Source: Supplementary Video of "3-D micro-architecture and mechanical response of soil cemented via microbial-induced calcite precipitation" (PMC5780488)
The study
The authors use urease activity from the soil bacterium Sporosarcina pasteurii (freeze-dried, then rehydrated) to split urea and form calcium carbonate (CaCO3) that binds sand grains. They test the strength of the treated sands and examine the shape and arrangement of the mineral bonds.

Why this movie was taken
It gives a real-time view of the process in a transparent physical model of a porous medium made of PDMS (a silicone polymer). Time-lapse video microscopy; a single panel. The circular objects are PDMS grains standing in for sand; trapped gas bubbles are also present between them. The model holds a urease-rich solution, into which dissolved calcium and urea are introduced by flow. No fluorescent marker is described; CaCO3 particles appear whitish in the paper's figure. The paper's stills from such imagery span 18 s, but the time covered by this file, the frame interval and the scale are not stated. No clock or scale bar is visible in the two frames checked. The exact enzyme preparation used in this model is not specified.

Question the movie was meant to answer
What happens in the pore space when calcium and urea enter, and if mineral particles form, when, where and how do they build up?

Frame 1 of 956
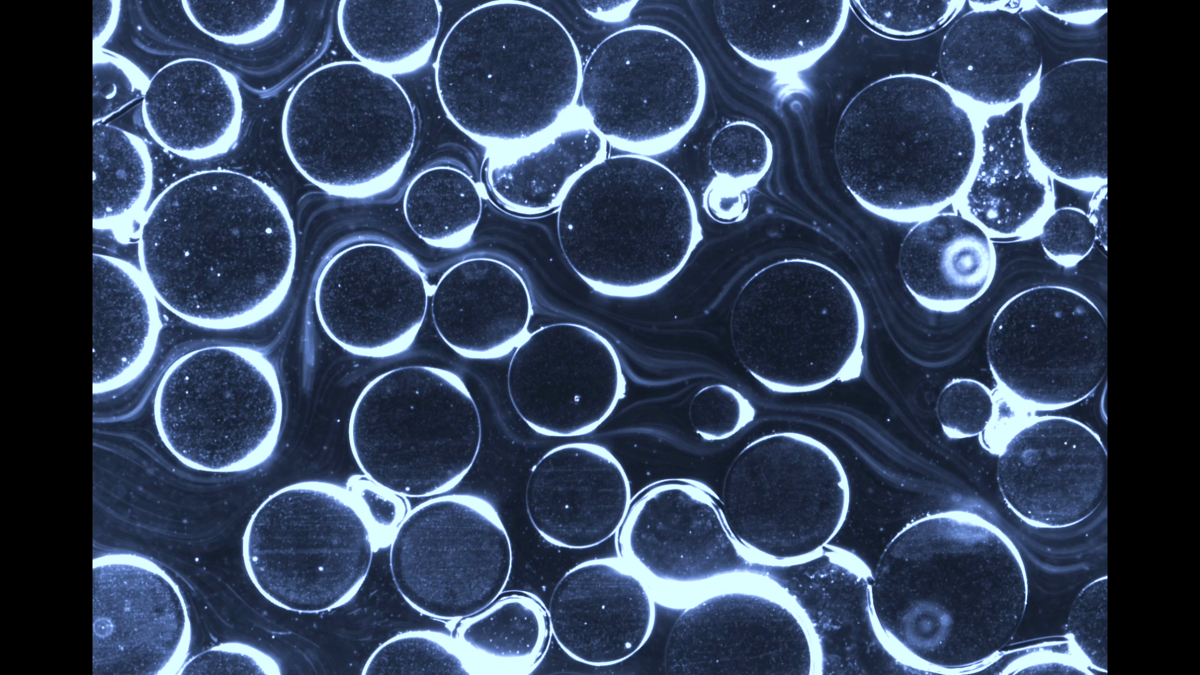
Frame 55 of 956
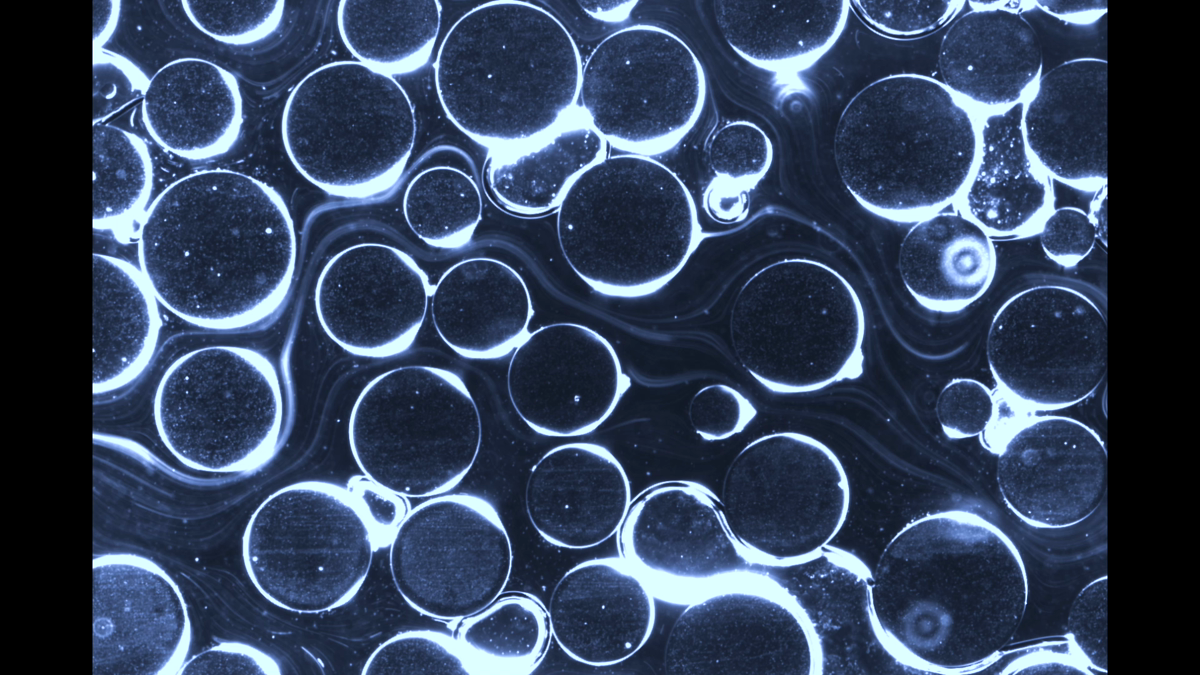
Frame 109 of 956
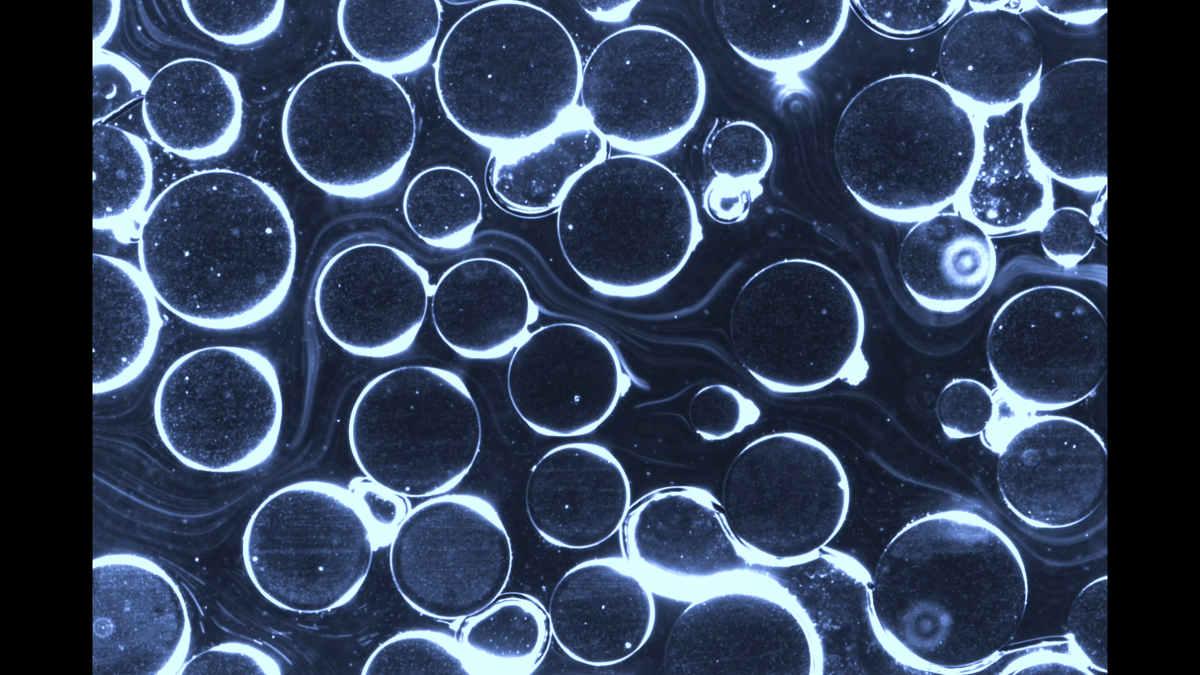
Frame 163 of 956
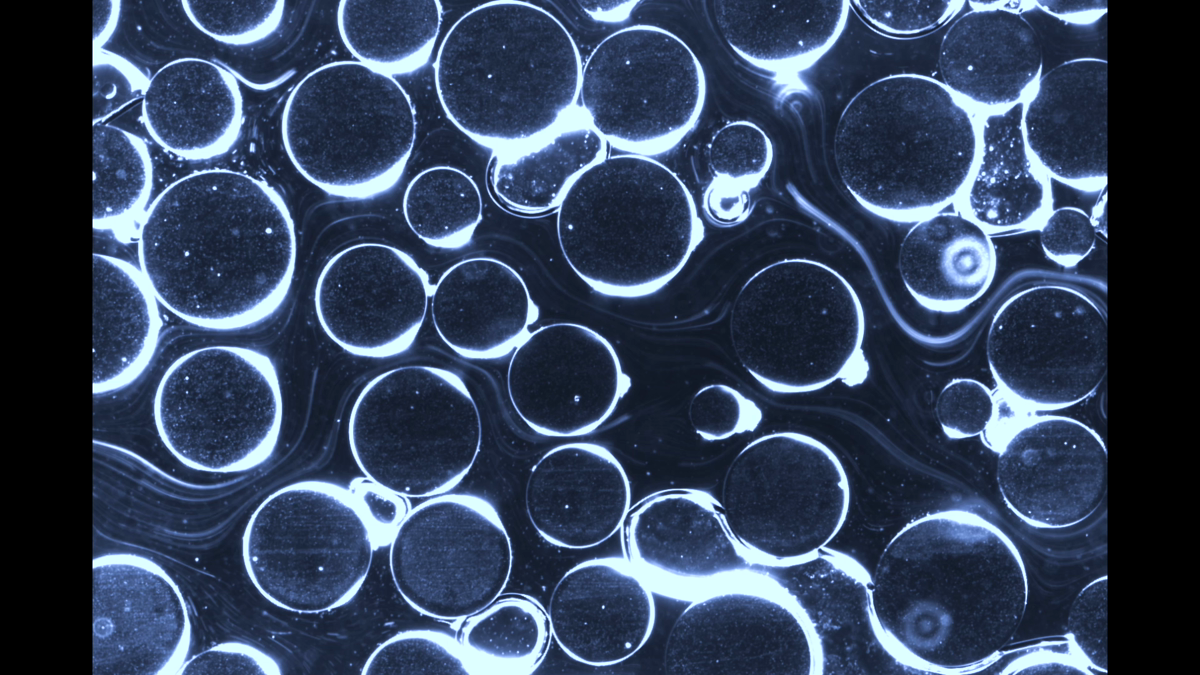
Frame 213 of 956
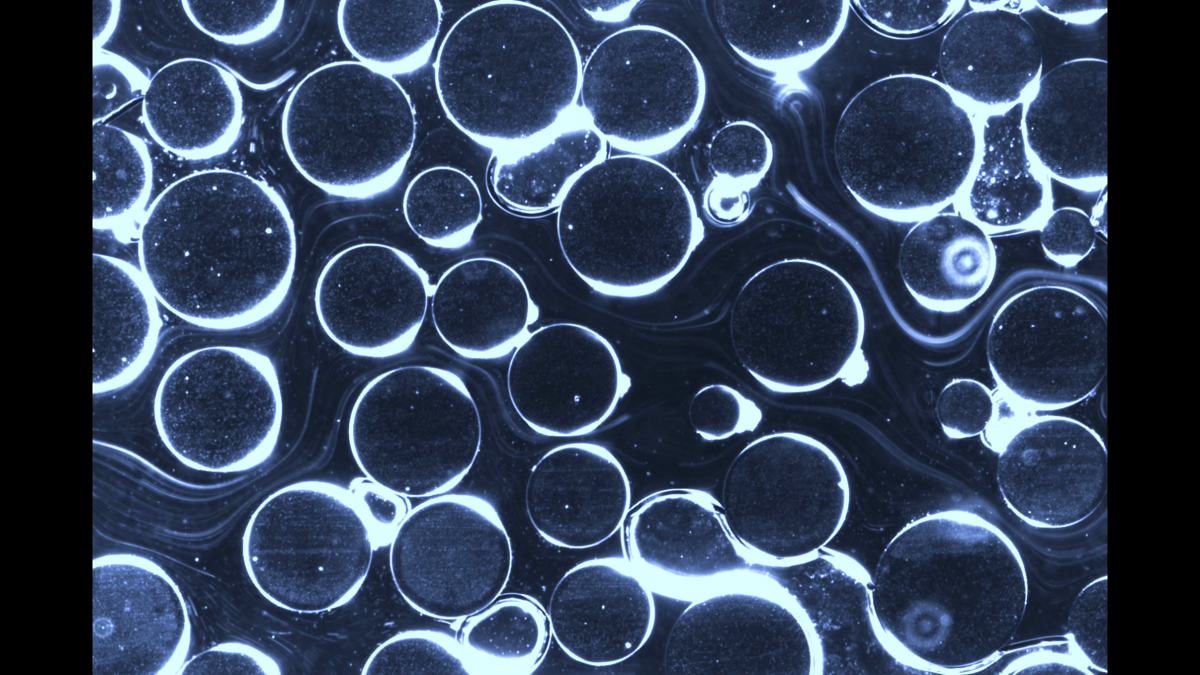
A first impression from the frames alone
Deposit texture follows flow: smooth, streamlined cones under fast flow become ragged, branched, porous masses as flow slows. Seen: through about frame 241 the lee caps are compact, with fairly smooth pointed ends. From about frames 481-587 the same sites carry granular, gapped, branching fringes, most clearly on the large central-right grain, and these remain at frame 935. Particle streaks shorten over the same period. Established: shear compacts or erodes weak aggregates, whereas low shear allows open, fractal-like packing. Inference: the build-up may be layered, with a dense core laid down in fast flow and a porous shell added in weak flow. The notes treat inner stability and outer turnover as a matter of attachment. A flow-recorded density gradient would explain both, and would mean injection rate sets cement quality. Larger incoming flocs could produce the same raggedness without any effect of shear.

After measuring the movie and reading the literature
Mineral caps turn ragged as flow slows
In one film, two of three measured mineral caps clearly went from smooth to ragged while the flow died away, with the early core left in place, but the film cannot tell whether weaker flow, cap growth or arriving clumps caused this, or whether the ragged part is more porous.

What cannot be tested comes first. There is one movie, one run and no constant-flow control; cap interiors are clipped white, so porosity cannot be read; and a same-time comparison of local speeds failed.

When calcium and urea enter this model of sand, white mineral gathers on the grains. The first reader saw smooth caps turn ragged as flow faded and proposed a dense core in a porous shell. The outline change holds for 2 of 3 caps. The file is 18 distinct stills, over which moving streaks shorten from about 121 to 6 px. The large grain's cap roughens from 1.04-1.07 to 1.29, and late stills exceed early ones in 15 of 15 analysis settings. The small grain's cap passes 12 of 15 but changes later than claimed; the tiny third cap passes only 8 of 15. A bubble edge does not roughen.

The caps are not on the lee side. The paper's arrow makes their right-hand faces upstream, and one floc-to-plug event agrees. My automatic direction and asymmetry tests were inconclusive.

The early core is kept: at least 97.9% of the large cap's pixels up to frame 427 are there at the end. It gained 44% of its later lasting area in a single still, by a piece close to floc size, yet that step gives only about a fifth of its roughness rise.

The cause is open. Speed, cap area, floc width and time move together; with area held, the speed correlation vanishes for the large cap. Several results speak against simple stripping by fast flow: material added in the fast stills was the best kept (0.94, 1.00, 0.82), the middle stage worst or near worst, and the third cap lost most slow-stage additions (0.12). Fine fringe forming in nearly still water does favour weak flow. Flocs, settling fines and growth may all contribute; I give that mixed account about 50%.

The source paper shows the start and end of these sites in Fig. 4a,b and describes gradual, layered deposition without discussing texture. Triangular clay deposits in front of pillars and upstream dendrites suppressed by higher flow are already published. What remains is a modest new case of a known kind. Matched-floc runs at several constant flow rates, imaged below saturation, would be needed to decide it.

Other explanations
1. Cap growth or age: bigger, older caps have rougher outlines whatever the flow. For: rho with area +0.96, +0.74, +0.74; for A, area outperforms speed in 15 of 15 settings by size of partial correlation. Against: C was rough at 300-400 px while A stayed at 1.05-1.07 up to 962 px, though C is threshold dependent. About 0.2.
2. Floc size alone. For: A's one-step gain; flocs widen as flow falls (rho -0.81). Against: that step gives only a median 19% of A's roughness rise; width adds little once speed is held for A at thresholds 120-180 (+0.07 to +0.24 at smoothing 2.5), though +0.84 at 210. About 0.1.
3. Shear alone, as the first reader proposed. For: rho up to -0.95 at A and B; published flow dependence of upstream build-up. Against: fast-stage material was best kept, C lost material in weak flow, and early granular clumps. About 0.1.
4. Imaging effects (saturation, blur, compression, passing flocs merged with caps). For: clipped caps, threshold-dependent step timing, C failing in 7 of 15 settings. Against: deposits are static, the bubble edge is unchanged, A passes 15 of 15. Less than 0.1 for A and B.

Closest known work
PMC8838163 (opened): nearest for the smooth cones. Clay in microfluidic chips forms triangle-like deposits in triangular low-velocity regions in front of pillars; moving air-liquid interfaces at increasing flow wash most away. Same: site, shape, low-velocity pocket. Differs: inert clay, constant flow in the main tests, no smooth-to-ragged change in the passages read.
PMC12369462 (opened): nearest for texture against flow. PDMS porous domain and single grain; dendrites at front stagnation regions at lower flow, suppressed at higher flow. Differs: sonicated colloids, separate runs per flow rate, no mineral reaction.
PMC9666553 (opened): MICP chip with large bacterial aggregates near the inlet when calcium solution enters, and crystals growing in place over hours. Differs: no deposit texture against flow in the passages read.
Left as new: only that, in one MICP movie, two upstream caps change outline over one run while the early core stays. Cause and porosity are not established.

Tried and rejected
My earlier draft said A's main outline change came with one floc; the check in a check shows that step is a large area gain but only a median 19% of the roughness rise, so the claim was dropped. First-pass roughness without the two-still filter was contaminated. Local streak speed per cap: too few streaks. Flow direction by displacement correlation: ambiguous. Left/right deposition asymmetry: automatic circles mostly false, and seeded circles fitted poorly and were misplaced for some grains, with mixed results (A 372 right/721 left, B 28/279, C 499/53), so neither supports nor refutes the upstream placement. Fractal dimension not attempted: caps are small and clipped. Cap density from brightness: clipped.

